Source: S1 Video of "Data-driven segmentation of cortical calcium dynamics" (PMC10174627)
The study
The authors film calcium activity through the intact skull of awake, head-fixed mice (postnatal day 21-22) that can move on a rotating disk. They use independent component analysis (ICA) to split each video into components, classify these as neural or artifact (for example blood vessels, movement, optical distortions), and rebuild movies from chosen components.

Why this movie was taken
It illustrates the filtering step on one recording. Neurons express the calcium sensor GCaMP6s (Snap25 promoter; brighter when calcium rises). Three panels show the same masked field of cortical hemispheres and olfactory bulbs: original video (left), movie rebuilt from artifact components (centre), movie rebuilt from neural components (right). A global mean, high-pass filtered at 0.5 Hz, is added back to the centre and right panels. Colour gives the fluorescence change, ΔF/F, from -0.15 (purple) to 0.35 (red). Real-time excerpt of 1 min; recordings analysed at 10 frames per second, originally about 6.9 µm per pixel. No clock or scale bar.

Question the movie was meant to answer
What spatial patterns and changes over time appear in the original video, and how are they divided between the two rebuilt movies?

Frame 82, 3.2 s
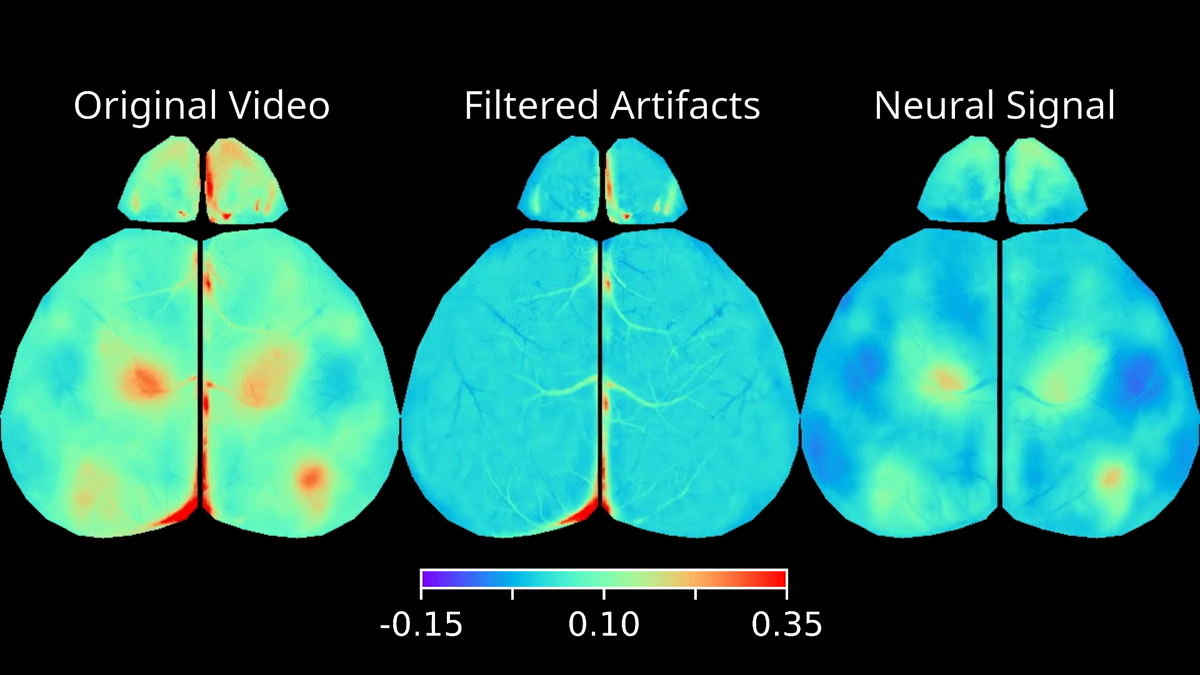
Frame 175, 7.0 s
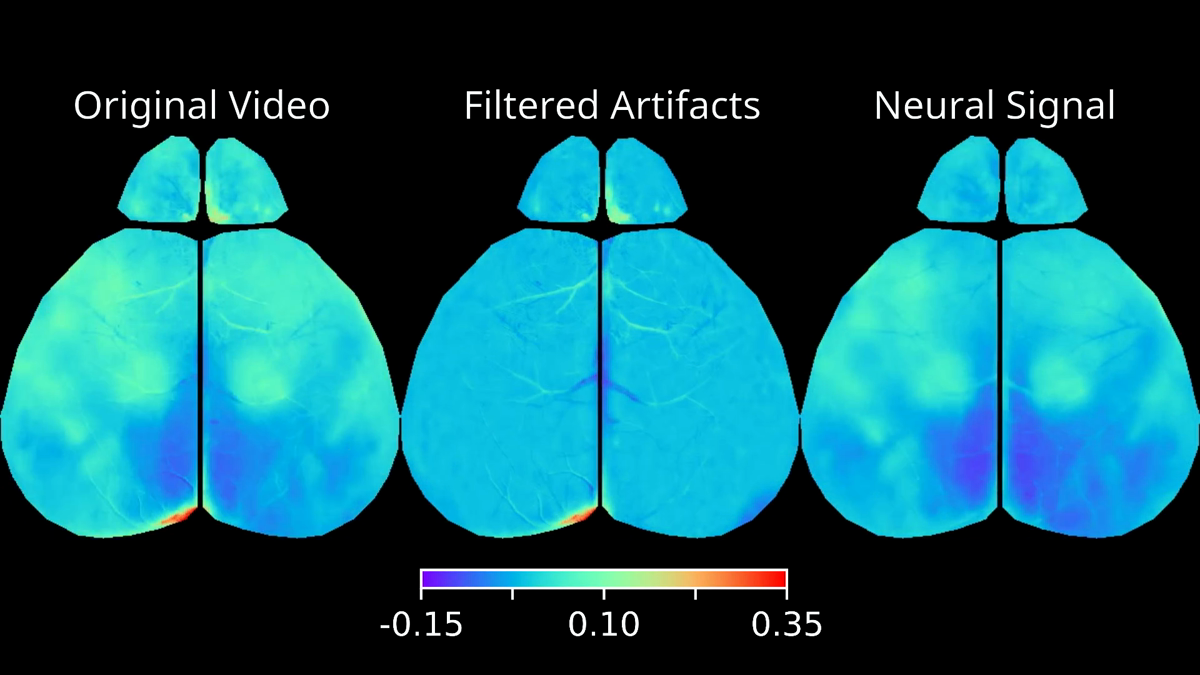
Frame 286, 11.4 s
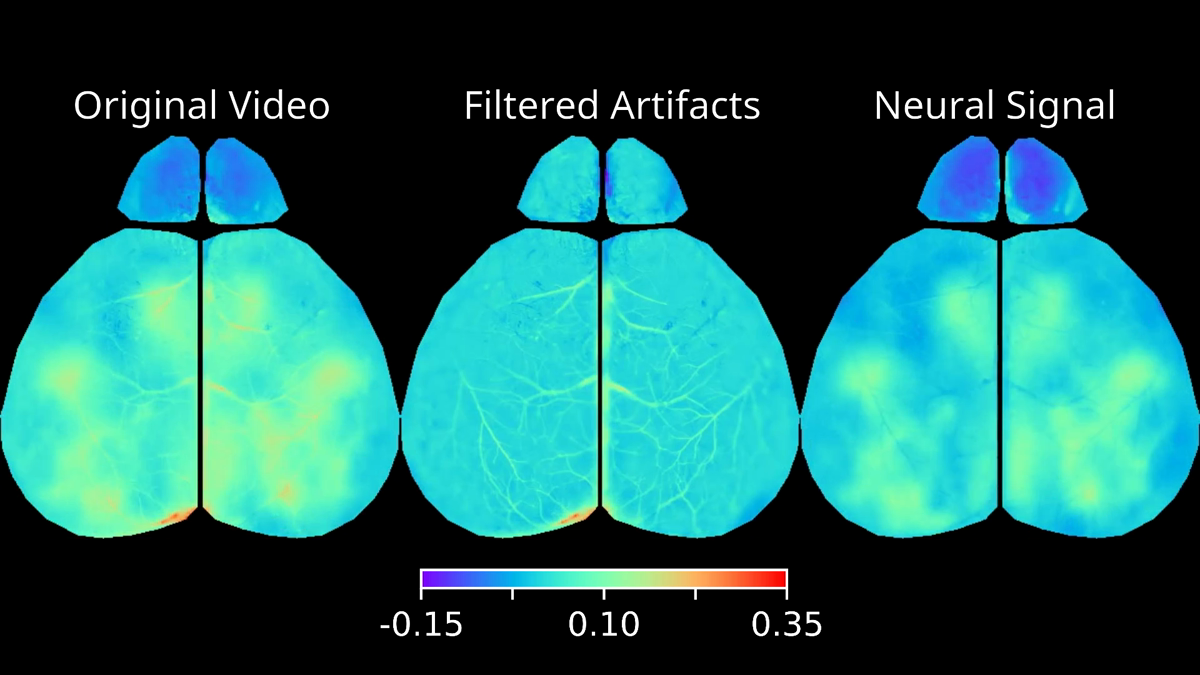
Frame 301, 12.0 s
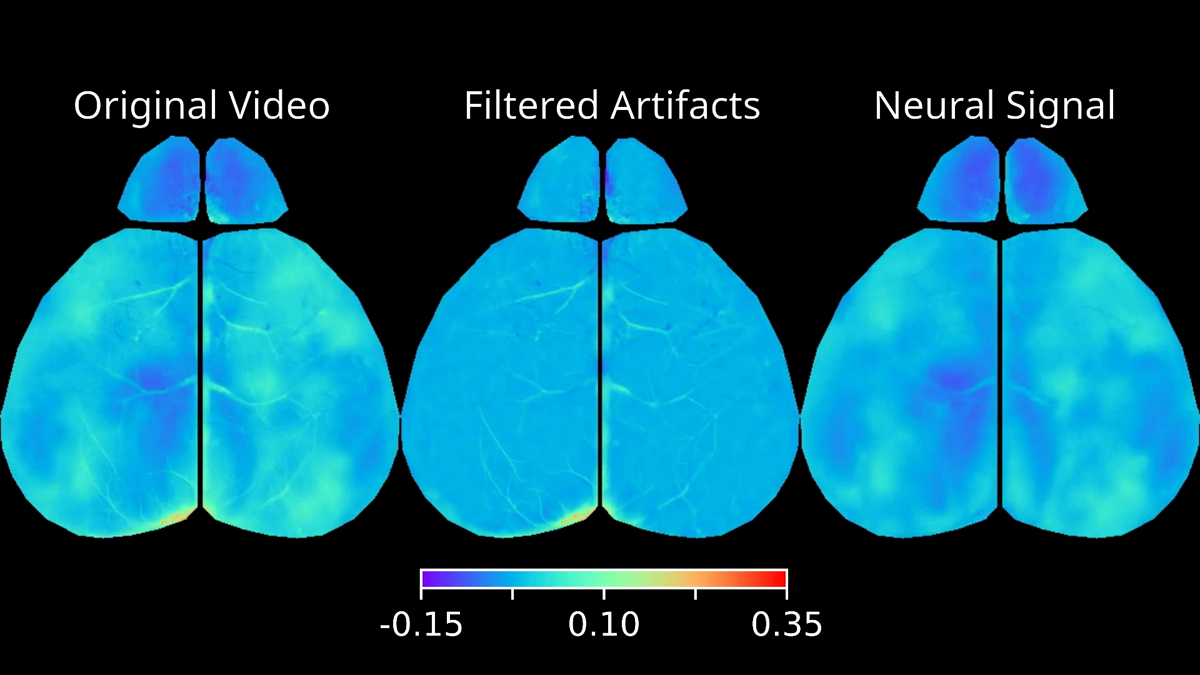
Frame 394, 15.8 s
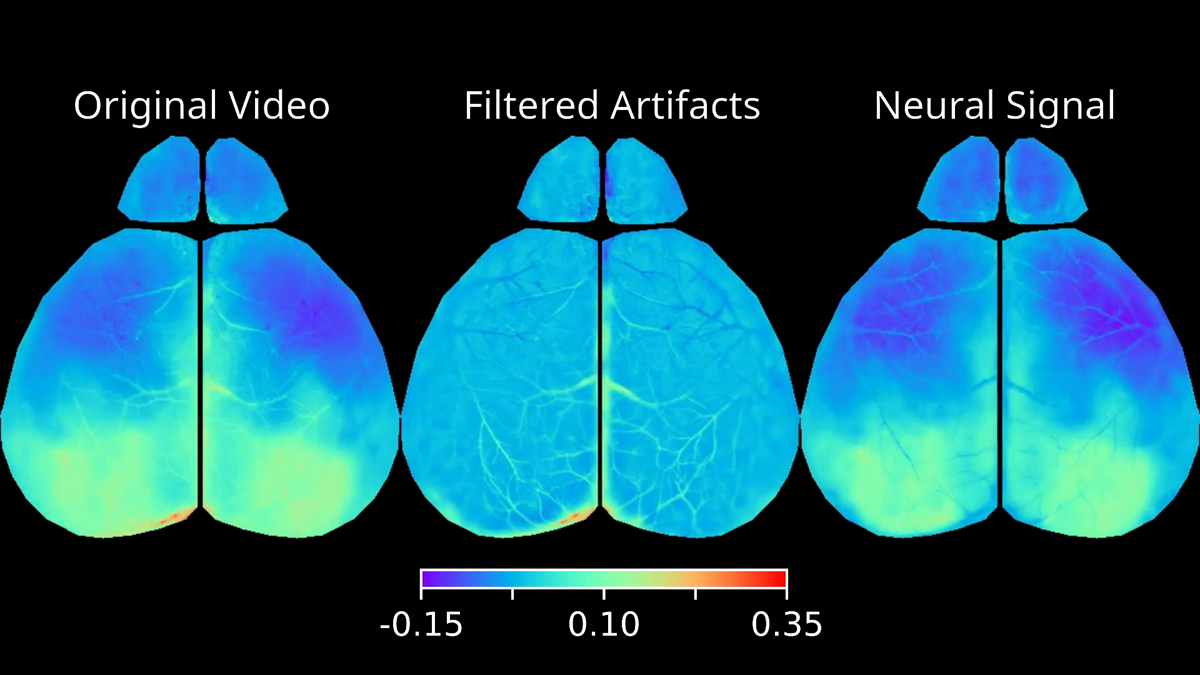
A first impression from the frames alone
Two large events about 32 s apart reuse the same four foci and start with the same hemispheric imbalance. Seen: at 3.2 s and again at 35.0 s the centromedial focus of the same hemisphere (left in the panel) is more compact and stronger. By 5.1 s and 36.0 s the other side has become at least as extensive. Sinus and medial bulb margins brighten in both events. The posterior pair does not repeat its imbalance as neatly. Inference: a stereotyped motor event, such as a running bout begun with a particular limb pattern, could drive a repeatable order; a fixed optical or expression difference would give constant imbalance rather than a handover. Only two events exist, so this is suggestive.

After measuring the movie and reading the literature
Same spots relight in bouts; handover not repeatable
In one young mouse, four of four large flare-ups, probably bouts of running, lit the same two pairs of brain spots; the left central spot was briefly stronger early in all three flare-ups whose start was filmed, but a clear handover to the right followed in only one.

The first reader saw two large events that relight the same four spots, begin with the left centromedial spot stronger and then pass to the right. I turned the colours back into fluorescence change and tested each part. The test that would settle the cause, aligning to wheel and limb video, cannot be run: none accompanies these movies. The repeatability test came out against the handover, which occurs in 1 of 3 events whose start was filmed.

The reuse of the same places is solid. The original global mean rises above 0.08 only around 3-7 s and 35-39 s. The second movie shows the same field and adds two events. All four event maps agree (r 0.78-0.91), while nine other windows correlate with the first event between -0.81 and 0.50. Centromedial peaks hardly move; the posterior ones vary more.

The early left excess has some support. In 3 of 3 filmed starts the left core leads by 0.037-0.052 within two seconds, each matched by 4% of background windows; a weak gain correction leaves 11%, 4% and 26%. Yet the first second of event one is balanced, and event three (second movie, start cut off) shows the right ahead, then the left.

The handover does not repeat. In event one the left core weakens to parity and then leads again. In event two it truly reverses, but at about 37 s, later than the frame cited. In event four it never reverses. The right-side gain at 5.1 and 36 s appears in wide regions and in thresholded area, where the right spot is broader than the compact left one, and it depends on the threshold. Asymmetry maps are similar early and late, and the cores show no consistent lag.

I conclude that these are probably running and whisking bouts with a familiar bilateral map, plus a modest, variable side difference in one animal. The paper pictures the same foci and plots the map with treadmill and whisking; Shimaoka and colleagues found a matching map with voltage imaging. That these events are running is inferred. Blood-volume contamination is not excluded: the sinus brightens with or before the foci, and a fluorescent-astrocyte control contains a faint centromedial patch.

What is left as new is small: a brief left bias at three starts, and one reversal. A locomotion preprint states that it did not study left-right differences. Left-right traces at every bout start, with paw video, would answer it.

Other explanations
1. Stereotyped limb-led order, left first then right: about 7%. For: early left excess 3 of 3; A and B early asymmetry maps alike (0.71). Against: core handover 1 of 3; A's first second balanced; C opposite; no consistent lag.
2. Repeatable left-first bias without handover (paw preference, posture on the disk): about 20%, a sub-case of the best explanation. For: 3 of 3 onsets. Against: one animal, three onsets, weakened by the gain fit in A and D; similar excursions occur outside events.
3. Constant optical or expression imbalance alone: about 10%. For: stable asymmetry topography. Against: L-R changes sign in B and C; linear gain r 0.18.
4. Haemodynamic or motion contamination as main cause of the foci: about 10%; contributor likely. For: sinus and bulb margins brighten too; the sinus reaches half-maximum with the core in A (both 2.52 s) and earlier in B (33.96 vs 34.80 s); S6 includes an astrocyte-GFP control component that is a faint centromedial patch, from controls whose patch-like components the authors label hemodynamics/neural activity; no haemodynamic channel. Against: foci persist in the neural rebuild; S9 control components, though sparse, show no obvious paired centromedial plus posterior positive pattern.
5. Display clipping: rejected for the order; about 3% of central pixels in the original panel, while neural-panel core means stay below 0.25.
Percentages are judgements; 2 overlaps the best explanation and 4 can coexist with it.

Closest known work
PMC10174627 (source, opened): same preparation, same foci, map tied to treadmill and whisking; no left-right timing.
PMC5883328 (Shimaoka et al. 2018, opened in passages): voltage imaging; running correlates positively with limb sensorimotor cortex, weakly positively with V1, negatively with barrel cortex. Same map; window over the left hemisphere, so no side order.
PMC10120783 (preprint, opened in passages): spontaneous and motorized locomotion, widespread activation at start, S1 strongest in steady walk. It says left-right differences were not investigated and averages homologous nodes.
Left as new: only the small early left excess (3 of 3 filmed onsets, one animal) and one reversal. No paper on repeatable side order at bout onset appeared in seven searches, judged by titles and openings.

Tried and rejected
Thresholded-area comparison: handover depends on threshold. Cross-correlation lag: no consistent sign. Fixed-gain model: weak fit (r 0.18), lowers but does not remove the early left excess. Phase-specific asymmetry maps: not phase-specific between early and late. S2 as a copy of part of S1: best sliding correlation of global means 0.68, so not a duplicate stretch; same session is inferred from mask and sinus pattern. Repeated frames: none among kept S1 frames (minimum difference 0.0046). Background windows overlap, and event boundaries were chosen after viewing, so percentiles are descriptive.

